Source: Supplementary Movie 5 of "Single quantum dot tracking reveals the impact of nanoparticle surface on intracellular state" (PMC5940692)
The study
The authors load fluorescent quantum dots (QDs) with five different polymer coatings into cultured cells by osmotic pinosome lysis (hypertonic loading for 10 min, then hypotonic medium for 3 min to burst the pinosomes). They track individual spots to measure their motion and brightness.

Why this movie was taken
It is one of five example movies, one per coating, in live Chinese hamster ovary (CHO) cells. Here the coating is pZW, a polydentate zwitterionic polymer. Left: a still brightfield image with the nuclear stain (Hoechst) in blue; scale bar 10 µm. Right: real-time HILO (inclined-sheet) fluorescence of the QDs, in grey; the area outside the cell is black. A spot may be one QD or a cluster; single QDs blink on and off. A quencher in the medium suppresses QDs outside the cell. Cells were imaged within 45 min of treatment at 19.6 frames per second, with no printed clock. The file contains repeated frames, and the right panel is blank in the last frame.

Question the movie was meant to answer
How do QDs with this coating behave inside the cell, in motion and in clustering?

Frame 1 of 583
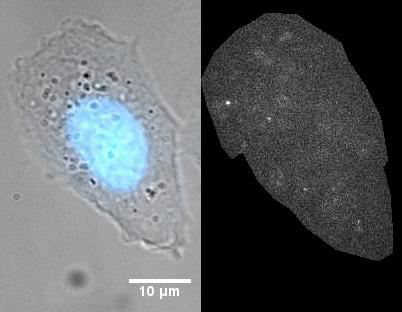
This is a single adherent CHO cell that has just been made to take up quantum dots. In hypertonic medium it drank the QDs into pinosomes. The hypotonic step should then have swollen and burst those vesicles, releasing the particles into a cytosol crowded with proteins, cytoskeleton and membranes. A free QD should diffuse there, while one that sticks to a structure, or stays in an unburst vesicle, should be slowed, confined or carried by motors. The zwitterionic pZW coat balances its charges and holds water, which should limit protein adsorption and clumping; the movie tests whether it does so inside a cell.

The cell is still spread, with an intact oval nucleus, so it has kept its overall form after the osmotic shocks. Granules and vesicles crowd around the nucleus; some could be leftover pinosomes, but brightfield cannot distinguish them from lysosomes or lipid droplets. Loading looks sparse: one bright spot lies in the peripheral cytoplasm, with dimmer ones near the nuclear edge. The bright one may be a small cluster or simply a QD better in focus. Fainter hazy patches are probably autofluorescence, or QDs that are out of focus or moving during the exposure. One frame cannot show motion or blinking, so free and trapped QDs cannot yet be separated.

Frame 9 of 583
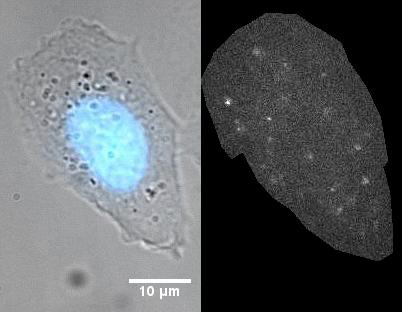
The QDs now separate into at least two kinds of behaviour, within less than half a second. The bright spot in the peripheral cytoplasm and the dimmer one at the nuclear edge hold their positions throughout, so those particles are probably bound to a structure or held in an unburst vesicle. A third, at the lower nuclear edge, stays put for the first few frames and then vanishes, through blinking or by leaving.

Elsewhere, faint spots appear in new places from one frame to the next, many of them soft or smeared. This fits small particles diffusing freely in the cytosol, fast enough to blur within an exposure and slip out of the thin lit sheet; blinking and noise must add to the turnover. Loading is therefore less sparse than the first frame suggested. Dim spots overlying the nucleus may be QDs in cytoplasm above or below it. The spots show no sign of merging, but this interval is too short to judge clustering.

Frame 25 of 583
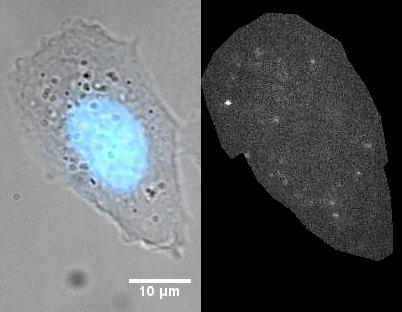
Most of the QDs keep behaving as free particles in the cytosol, while a few stay trapped. Over roughly 0.8 s the bright peripheral QD stays put, strengthening the case that it is bound or enclosed. A soft spot near the broad end also keeps its place, and another on the nuclear flank holds for about half a second. A second spot appears beside the peripheral QD and shifts from one side of it to another over about 0.6 s, staying within about 1 µm. A free QD should leave sooner, so this neighbour is probably loosely restrained there, though successive visitors could mimic it.

Elsewhere, a spot shifts by 1 to 3 µm between views about 0.1–0.15 s apart. If the shorter shifts are one QD, it diffuses at around 2 µm²/s, too fast for typical motor transport; the longest ones more likely join different particles.

The nuclear-edge QD I called held goes dark. A different, softer particle then appears about 2 µm away over the nucleus and creeps to within about 1.3 µm of the dark site in 0.4 s. Most spots lie around the nucleus, as expected if QDs are too large to cross nuclear pores readily. No clustering is evident.

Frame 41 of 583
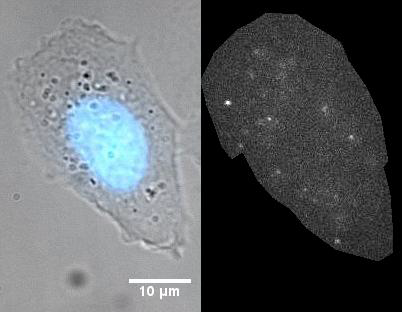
Two QDs now flicker close together where the nuclear edge faces the peripheral QD: a rim QD on the edge itself, and the newcomer about 1.3 µm farther in, over the nucleus. Over about 0.8 s the newcomer is bright, fades, returns and fades again. The rim QD relights at the point where it had gone dark, first dim beside its bright partner, then comparable, and finally the brighter of the two. The alternation fits blinking of one or very few QDs at each place, though small shifts in depth could contribute. Return to the same point after almost a second of darkness argues that the rim QD is anchored or enclosed. The two do not merge.

A third spot reappears at much the same place by the lower nuclear edge, perhaps another blinking, confined QD. The bright peripheral particle remains fixed, and a neighbour appears beside it for a few frames without joining it. Elsewhere, including toward the cell's tapered end, faint spots keep turning over, consistent with freely diffusing, unclustered QDs.

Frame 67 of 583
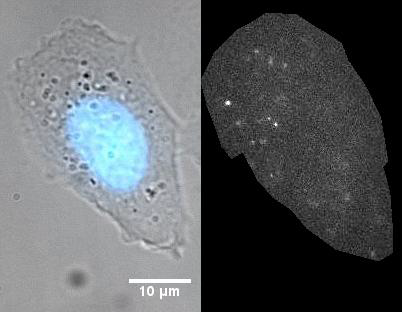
The cell now contains a small, long-lived confined population of QDs within a largely free one. The two QDs at the nuclear edge remain close neighbours after roughly another second, about 1.3 µm apart at first and about 1.5 µm at the end. The rim QD stays lit throughout, while its inner partner starts faint, returns, dims and ends the brighter of the pair. That supports two separate blinking particles rather than one moving QD. A third, dimmer QD at the lower nuclear edge also holds its position for most of the interval before disappearing.

The bright peripheral QD remains fixed, and a neighbour half a micrometre to a micrometre away shows, vanishes and returns on the same side. It is probably a blinking or wandering particle held nearby, perhaps on a shared structure or in an adjacent vesicle.

Elsewhere, spots come and go between views, consistent with free diffusion through the lit sheet. None of the close neighbours merges, so there is still no sign of progressive clustering.

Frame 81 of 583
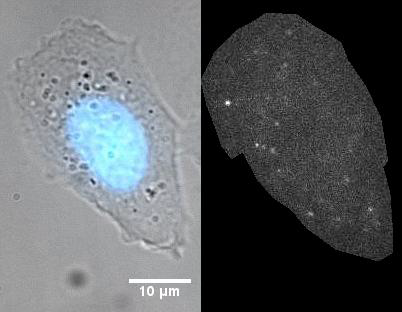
The pZW-coated QDs keep their two modes of behaviour. Over about 0.7 s the two QDs at the nuclear edge stay about 1.5–1.6 µm apart and change brightness independently: the rim QD is bright while its partner dims, both are dim for one frame, the partner then dominates, and at the end only a faint partner remains. Two separately blinking particles explain this; one structure moving in and out of the lit sheet would dim them together.

Nearer the lower nuclear edge and along the adjoining flank of the cell, spots recur within patches about 1–1.5 µm across, and three lie in a row at the end. These are loosely restricted particles or several different ones, less firmly held than the rim QD.

The bright peripheral particle remains fixed while its neighbour appears, drifts up to about 1.7 µm away, softens and disappears, so the two are not joined. In the tapered cytoplasm, groups of faint spots scatter or vanish within about 0.1 s, so their proximity looks like chance encounters of freely diffusing QDs, not clustering.

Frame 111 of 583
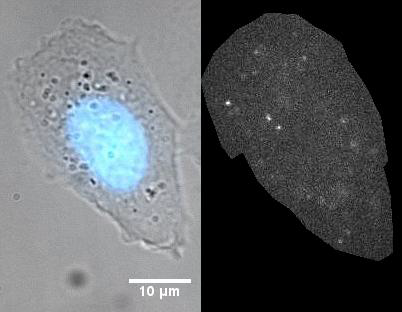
The pZW-coated QDs are still mostly free, but the confined ones are not all equally fixed. Over about 1.5 s the peripheral particle stays put, whereas the QD just inside the nuclear outline creeps about 0.7 µm away from the rim, nearly 0.5 µm/s. Because the peripheral QD does not shift, this is not stage drift. The creeping QD probably rides on a slowly moving structure or vesicle; slow transport and wandering in a small compartment cannot yet be told apart.

The rim QD is dark for about 0.7 s, then relights at its old point. The gap between the two has grown from 1.6 to about 2.3 µm because only the inner one moved, so they do not share a rigid anchor.

At the lower nuclear margin, two spots each persist for about a second while wandering 1 to 2 µm, which favours loosely restrained particles there. Nearer the side of the cell, spots recur within a patch about 1.5 µm wide, as from a loosely confined QD or several.

In the tapered cytoplasm, a tight group disappears within about half a second, so proximity has not become lasting clustering.

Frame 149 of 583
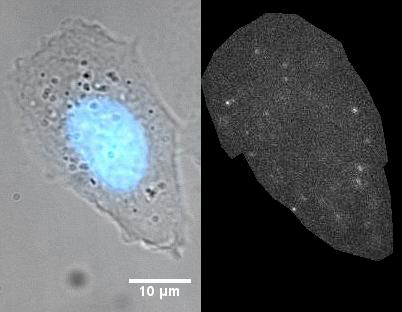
The pZW-coated QDs remain a mostly free population with a few held particles over these roughly 1.9 s. At the nuclear edge, the inner QD goes almost dark while the rim QD stays lit for most of the time. Glimpses of the inner one put it at 2.0–2.2 µm from the rim, so its outward creep has stopped and may have reversed slightly. By the end both have faded, leaving at most a faint spot nearby. The staggered losses favour two separately blinking QDs over one structure leaving the lit sheet, and the pause makes a restrained particle or an intermittently moved vesicle more likely than steady transport.

In the narrow cytoplasm beside the nucleus, a spot recurs within a patch less than 1 µm across, probably one loosely tethered or enclosed QD. The peripheral particle stays fixed. Along the opposite margin, soft spots turn up micrometres apart from view to view, as expected of free diffusion, although identities cannot be linked. Nothing visibly merges, so clustering still is not building up.

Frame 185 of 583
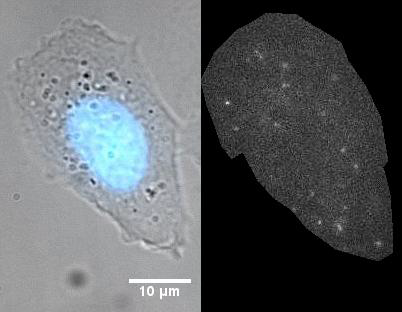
The cell is holding pZW QDs at more sites than the few I described, although most particles still look free. Over about 1.8 s the bright peripheral QD stays fixed. A soft spot toward the broad end keeps returning to one small area, and another at the cell's lower margin repeatedly vanishes and relights in place. That pattern fits blinking QDs that are bound or enclosed; the marginal one could also sit at the plasma membrane. At the nuclear edge, the rim QD is dark for most of the interval and relights in place near the end, when its inner partner is only faintly visible, about 1.8 µm away.

Between the nucleus and the broad end, a dim spot flickers at one point through nearly the whole interval, joined at the end by another about 3 µm closer to the nucleus. Both lie over the dark granules, so they may be in unburst or maturing pinosomes, though granule autofluorescence could contribute and the brightfield view is not simultaneous.

By contrast, the bright spot and close pair on the opposite flank disappear within 0.3 s. In the tapered cytoplasm more QDs become visible, but their arrangement keeps changing, as expected of diffusion, with no lasting merger.

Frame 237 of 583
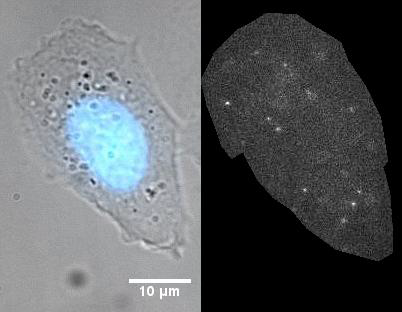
The held pZW QDs show that being confined is not the same as being immobile. Over about 2.7 s, the inner QD at the nuclear edge brightens about 1.6–1.8 µm from the rim, closer than where it was last bright, lingers there, then moves steadily away for the last second. The rim QD keeps its point, so the gap grows from about 1.5 to 2.4 µm at roughly 0.7 µm/s. The track lies inside the nuclear outline, so this particle is probably in the cytoplasm just above or below the nucleus. Approach, pause and renewed departure fit an intermittently motor-driven vesicle, or wandering in a compartment one to two micrometres across.

The peripheral QD remains fixed and dims for moments before recovering. That suggests few QDs rather than a large cluster, although a brief change of depth is possible. One spot between the nucleus and the broad end and another at the lower nuclear edge relight in place, probably also held. Elsewhere, including the tapered end, the arrangement keeps changing, consistent with free diffusion and no accumulating clusters.

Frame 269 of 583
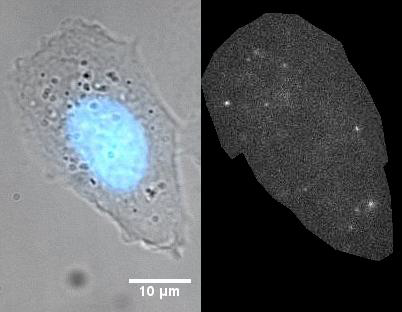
The wandering pZW QD over the nucleus continues its outward journey in these 1.6 s, then fades. Its distance from the rim QD grows from about 2.4 to 2.8 µm in roughly half a second, so the preceding shift was part of a longer run, not a brief hop. It then stops, broadens and dims over the next half second, which fits a particle moving out of focus better than blinking alone. The rim QD stays at its point and flickers until the very end. A dim spot then lies about 2 µm from it; it may be a different particle.

The peripheral QD dims and recovers in place without going fully dark, so it may hold more than one QD. The lower nuclear-edge QD is now lit almost continuously at one point, and spots at the broad end also recur at nearly fixed points. Between the nucleus and the broad end, one spot flickers in place while others appear up to 3 µm away, so a held particle there has mobile neighbours.

Along the opposite flank and in the tapered cytoplasm, the arrangement changes between views, consistent with free diffusion. I see no lasting merger.

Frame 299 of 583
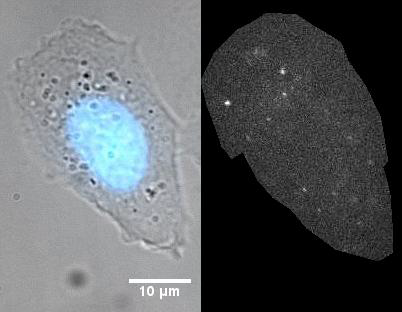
The contrast between free and held pZW-coated QDs is clear over about 1.5 s. On the flank opposite the fixed peripheral particle, a sharp spot is followed 0.25 s later by a blurred one 1.3 µm away, then nothing. If this is one QD, it diffuses at roughly 1–2 µm²/s as it leaves the lit sheet. The bright group in the tapered cytoplasm likewise breaks up within about half a second, and only dim, changing spots follow, so proximity again has not become aggregation.

Held QDs instead relight in place. The one at the lower nuclear edge goes dark twice for about 0.15 s and returns each time to the same point. The rim QD also relights at its old point after about 0.6 s of darkness. Nearly 5 µm from it, at the nuclear edge nearer the broad end, a spot sharpens where there had been only haze and keeps its position while flickering, perhaps a QD moving into focus and then held.

Between the nucleus and the broad end, the long-lived flickering spot is lost about halfway through, after most of the recording so far. At the end a bright spot appears about 1 µm from that site; it could be the same loosely confined QD or a second particle among the granules.

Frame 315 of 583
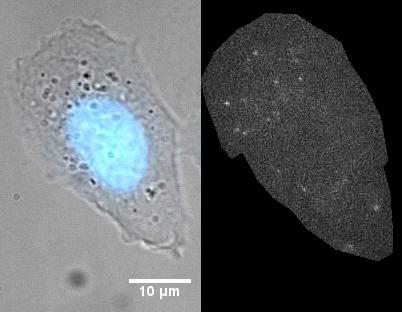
The cell restrains pZW QDs in its tapered cytoplasm too, a region I had described as freely diffusing. Near the side margin there, a soft spot recurs within roughly half a micrometre for about 0.5 s, brightening and blurring while other spots come and go. A free QD should leave that area in this time, so it is probably loosely tethered or enclosed near the edge of the lit sheet; successive particles are less likely.

At the lower nuclear edge, the held QD fades and brightens in place. A brighter spot about 4 µm away shows in only one view, as expected of a mobile or blinking QD.

Between the nucleus and the broad end, both bright spots vanish within 0.15 s. Spots return within about 0.8 µm of the position nearer the nucleus, but not to the other, which favours two particles over one loosely confined QD. The rim QD relights twice in place. The peripheral particle stays fixed but dims at the end, and nothing visibly clusters.

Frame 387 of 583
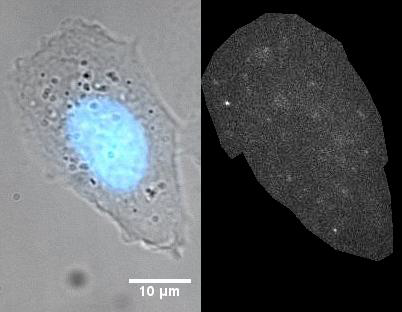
The cell keeps a few pZW QDs anchored for seconds while most of the visible population turns over. Over about 3.7 s, the rim QD holds one point while it sharpens, brightens and fades, and the lower nuclear-edge QD drops out and relights in place. Binding or an unburst vesicle would explain both. The peripheral particle dims and recovers without moving. A neighbour about 0.9 µm away is gone 0.6 s later.

Restraint can also end. In the tapered cytoplasm, a QD relights at the restrained site after about half a second of darkness, keeps its place for nearly half a second as it sharpens, then leaves at full brightness, crossing about 2 µm in some 0.3 s before it fades. If it is the same particle, that looks like release from a loose hold into diffusion, and blinking cannot account for it. Toward the broad end, spots range over about 2 µm, so that site is less fixed than I described; a wandering vesicle or successive QDs could explain it.

On the opposite flank, the brightest spot, possibly a small cluster, shows in one view only. Three spots 1–3 µm apart likewise disperse or go dark within 0.6 s. Nothing visibly accumulates into clusters.

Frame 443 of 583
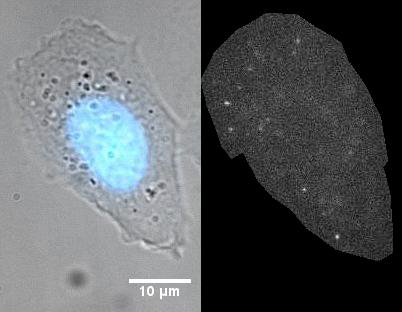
The cell keeps pZW QDs firmly at only a few sites over these roughly 2.9 s; nearby particles are more loosely restrained. The peripheral QD dims and recovers in place. The one at the lower nuclear edge goes dark for about 0.8 s, then relights at the same point for at least a second. The rim QD recurs faintly at one point throughout. Attachment or enclosure fits all three. A broad, dim halo also appears over the nucleus, close to where the wandering QD had faded, so that particle may still be there, well out of focus.

About 4 µm from the peripheral QD, spots now recur within roughly 1 µm for a second, as from a QD in a small compartment or several successive ones. Near the lower margin, spots spread over 1–2.5 µm, so the hold there was either temporary or involved more than one QD.

On the opposite flank, a soft spot gives way to one about 4 µm away, then neither remains. Free diffusion could explain that, but the identities cannot be linked. Nothing visibly merges or builds up into clusters.

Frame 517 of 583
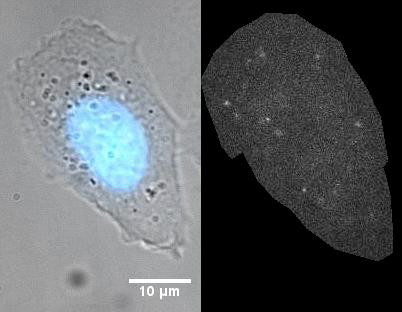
The cell still holds pZW QDs at a few persistent anchoring or enclosure sites while others pass through, over roughly 3.8 s. The rim QD goes dark once, relights at the same point, then becomes sharper and brighter, as expected of a blinking QD on a bound structure or in a vesicle. A soft, ring-like spot stays over the nucleus nearly 3 µm away, just where the wandering QD faded. It is probably that particle or one like it, now held above or below focus. The peripheral QD and the one at the lower nuclear edge also stay put, the former dimmer at the end.

Near the peripheral QD, spots now range over about 2.5 µm, so the roughly 1 µm compartment I proposed is too small, or several QDs pass there. Toward the broad end, a soft spot keeps returning to one small area.

The tapered cytoplasm shows free movement most directly. One bright spot there is lost within about 0.1 s; soon afterwards a spot travels about 2.6 µm along the tip in half a second, followed from frame to frame, which fits diffusion at one to a few µm²/s. Nothing visibly merges or accumulates into clusters.

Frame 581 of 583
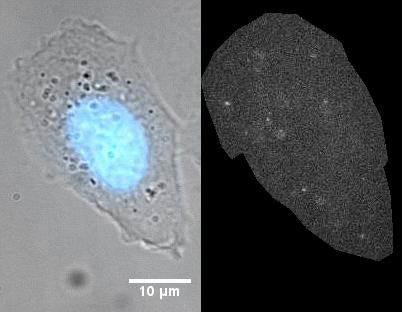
The cell ends the recording with its pZW QDs still divided between a few held particles and a mobile population. Over about 3.3 s the rim QD stays lit at its point with hardly a break, and the lower nuclear-edge QD goes dark for about a quarter of a second and relights at the same point, as expected of particles that are attached or enclosed. The peripheral QD stays fixed but loses about half its brightness over the last second, with one dip of about 0.25 s almost to darkness. The soft spots at the broad end and over the nucleus persist, probably held above or below focus.

In the tapered cytoplasm, one QD can be followed almost continuously for about 1.4 s. It wanders some 4 µm toward the tip in irregular steps, as expected of diffusion at around 1–2 µm²/s rather than motor transport. On the opposite flank, successive spots lie about 0.6, 1.4 and 2.3 µm apart at half-second intervals, compatible with similar motion. Near the broad margin, sharp spots wander for about half a second, then are gone.

Nothing visibly merges or accumulates over the movie, consistent with the coat limiting aggregation, though it cannot exclude small clusters present from the start.

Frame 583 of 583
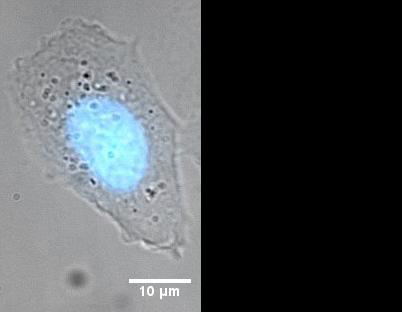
The pZW-coated QDs show no new behaviour in this last 0.1 s. The peripheral QD almost goes dark within a single step of about 0.05 s, leaving only a trace at the same point. An abrupt loss without displacement is what blinking of a few QDs would produce, and a large cluster should not drop so far at once. It has dimmed repeatedly but never vanished completely, so it is probably more than one QD. The rim QD, the soft one over the nucleus and the one at the lower nuclear edge all keep their sites. A spot in the tapered cytoplasm shifts by roughly 0.4 µm, compatible with slowed diffusion, though one faint step is weak evidence.

The fluorescence view is blank in the final frame, so it says nothing about the QDs' fate. Overall, the cell contains mostly mobile particles plus a few persistently held ones, with no visible clustering. Whether the held QDs are bound to structures or enclosed in unburst pinosomes remains unresolved without a vesicle marker.

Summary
The hypotonic shock was meant to burst the loaded pinosomes and release the pZW QDs into the CHO cytosol. Over about 30 s (by frame number), the particles showed a split that was already visible by 0.5 s. Many faint, soft spots moved through the cytoplasm and left the lit sheet, although blinking also contributed. A few were held. The peripheral QD stayed lit at one point throughout, while one on the nuclear rim and one at the lower nuclear edge repeatedly went dark, for up to about 1 s, and relit at the same points for the whole recording. A QD just inside the nuclear outline was held differently: it crept from about 1.3 to 2.3 µm from the rim QD over 4 s, came back to about 1.5 µm, then ran out to 2.8 µm at about 0.7 µm/s and went out of focus. Another spot, near the granules, held for about 14 s and was lost. Some spots ranged over 1–2.5 µm, suggesting looser restraint, and one in the tapered cytoplasm left its site while still bright. Binding to a structure and enclosure in an unburst vesicle both remain possible for the held QDs. I saw no QDs merge.

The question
PZW QDs are mostly mobile, with a persistent held minority. In an average frame about 60% of detected spots have no lasting site and a little over a third are held, so individual particles passing through greatly outnumber the held ones. Frame-to-frame steps suggest about 1–2.5 µm²/s for the mobile QDs; one followed for 1.4 s (frames 536–565) gives about 1.8. Identities are ambiguous for most spots, so these are estimates. Clusters did not build up. The rim and lower nuclear-edge spots go fully dark, so each is probably one or very few QDs; the peripheral one never does, so it may be a small cluster. Steady spots carry about 30% of the spot light here, against roughly 70–97% in the study's movies of the other four coatings in CHO cells. Display scaling and loading differ between those movies, and each shows one cell, so the comparison agrees with low clustering but does not prove that pZW prevents it. Frame 583 has no QD data.

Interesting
First, a QD moved back and forth over the nucleus while its neighbour on the rim stayed still (frames 27–110 and 212–255). It may sit in a vesicle moved intermittently by a motor, or wander within a small compartment. I am sure of the movement but not of its cause. Co-imaging a vesicle marker and microtubules, with and without nocodazole, would separate these.

Second, the mobile QDs avoid the nucleus: more than 2 µm inside its outline they are about twelve times sparser than in the cytoplasm. Passive entry through nuclear pores is limited to particles below about 9 nm (PMC11329721), and coated QDs are probably larger. My confidence in the exclusion is high and in its cause moderate, because the nucleus could also keep cytoplasmic QDs out of a thin sheet simply by occupying its volume. Smaller QDs, or QDs carrying a nuclear import signal, would test it.

Third, held QDs can be released: in the tapered cytoplasm a spot kept its place, then crossed about 2 µm in 0.3 s (frames 327–339). Transient binding or local crowding could explain this. My confidence is moderate, because the site was dark for half a second beforehand and identity is inferred. Faster, sparser tracking, with brightness calibration and actin disruption, would help.

